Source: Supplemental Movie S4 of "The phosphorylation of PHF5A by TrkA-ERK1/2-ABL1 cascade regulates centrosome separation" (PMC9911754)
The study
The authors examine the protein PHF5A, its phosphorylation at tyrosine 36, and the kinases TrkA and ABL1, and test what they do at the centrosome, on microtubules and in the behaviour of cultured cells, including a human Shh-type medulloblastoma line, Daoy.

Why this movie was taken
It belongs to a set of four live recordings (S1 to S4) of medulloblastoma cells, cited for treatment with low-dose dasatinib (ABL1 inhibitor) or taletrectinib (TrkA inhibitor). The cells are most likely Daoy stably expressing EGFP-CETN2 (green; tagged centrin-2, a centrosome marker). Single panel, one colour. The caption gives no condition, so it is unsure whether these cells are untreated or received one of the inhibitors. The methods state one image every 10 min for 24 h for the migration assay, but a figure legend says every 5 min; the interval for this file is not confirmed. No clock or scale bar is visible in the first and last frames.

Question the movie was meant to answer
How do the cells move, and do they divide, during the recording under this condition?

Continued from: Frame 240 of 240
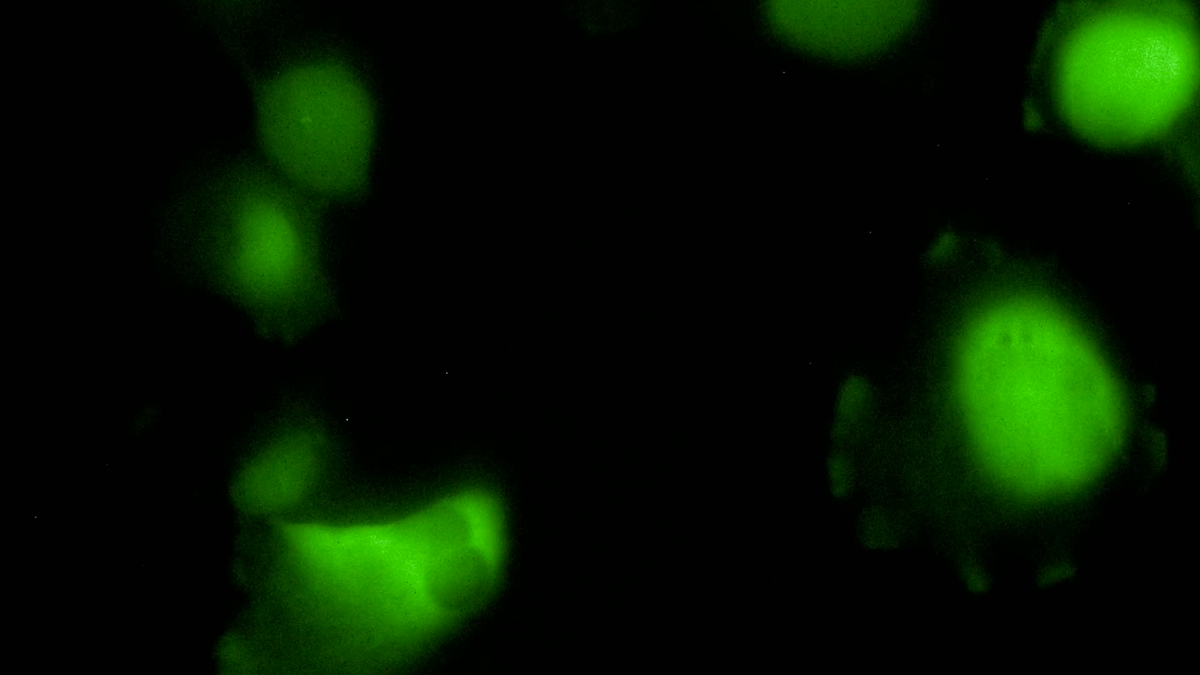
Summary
These probably Daoy cells crawl by coupling actin protrusion and adhesion to actomyosin retraction of the rear, normally along an axis stabilised by microtubules. Here that coupling is loose. About every sixth frame repeats the one before, so the 240 frames hold 199 distinct images: about 16.5 h at 5 min or 33 h at 10 min, neither matching the stated 24 h. Lamellae repeatedly form, break into tips and reappear elsewhere, while bodies follow slowly.

Three cells lose their spread form, round up for a long time, break abruptly into lobes and re-spread without clearly separated daughters. The first rounds at 18–21, becomes ragged and three-lobed at the field border at 52, and is spreading by 61–67. The second rounds at 47–53, deforms around anchored membrane, forms two bridged lobes at 94, and recovers at 121–152 (about 8–21 h into the movie). The third rounds at 138–142, breaks up at 197, shows two lobes at 205–210, and is re-spreading as one body by 230–240. Single centrin foci probably mark centrosomes in faint cells; bright diffuse EGFP-centrin-2 hides them in rounded cells.

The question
The movie answers this partly. Cells move slowly. The central cell's paired regions travel about three-quarters of its starting length, mostly in two phases (1–82 and 132–240) with a near standstill between. The faint cell's centrosome drifts about two widths of its cell body toward the central cell by 133, and the dim cell travels about a body length before rounding. The second rounded cell regains a lamella, but its wandering front moves its core little (162–240).

No completed division is clearly seen. The lobed forms at 52, 94 and 205–210 are probably attempted mitotic exits, but the second and third cells each end as one apparent body, and the border hides the first cell's outcome. In two companion recordings (S1, S2; conditions also unstated) four rounded cells split into two clear daughters under the same imaging, after only 11–14 images round; here it takes 28, 38 and 46–53 images. A dividing cell in S3 takes 23. This suggests delayed mitosis with failed cytokinesis, but rounding can also occur in interphase (PMC10165398). With treatment unconfirmed and few cells, neither motility nor failed division can be attributed to TrkA or ABL1 inhibition.

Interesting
1. Long rounding that ends in an abrupt lobed form and then one body: the second cell spends roughly 5–12 h round. Failed cytokinesis after delayed mitosis fits best; mitotic slippage, overlapping daughters or non-mitotic contraction remain possible. I am confident of the long rounding and the lobes, less sure of the cause. Imaging H2B and tubulin at lower exposure, with a cyclin B1 reporter, would separate these.

2. Persistent paired regions: the central cell keeps two adjacent, equal, mildly dim bodies from frame 1 to 240, rotating together. They are probably twin nuclei, perhaps from an earlier failed division, because cells in the companion recordings, including a new daughter, show single regions of similar size and contrast. Vacuoles are not excluded. A live DNA dye and a lysosome or membrane marker would decide.

3. A front that wanders around the rim: the second cell's strongest lamella relocates at 177–240. Microtubules or adhesions may fail to stabilise Rac activity. I am fairly sure of the relocation, not the mechanism. Rac biosensor, EB3 and paxillin imaging across vehicle, dasatinib and taletrectinib could test it.

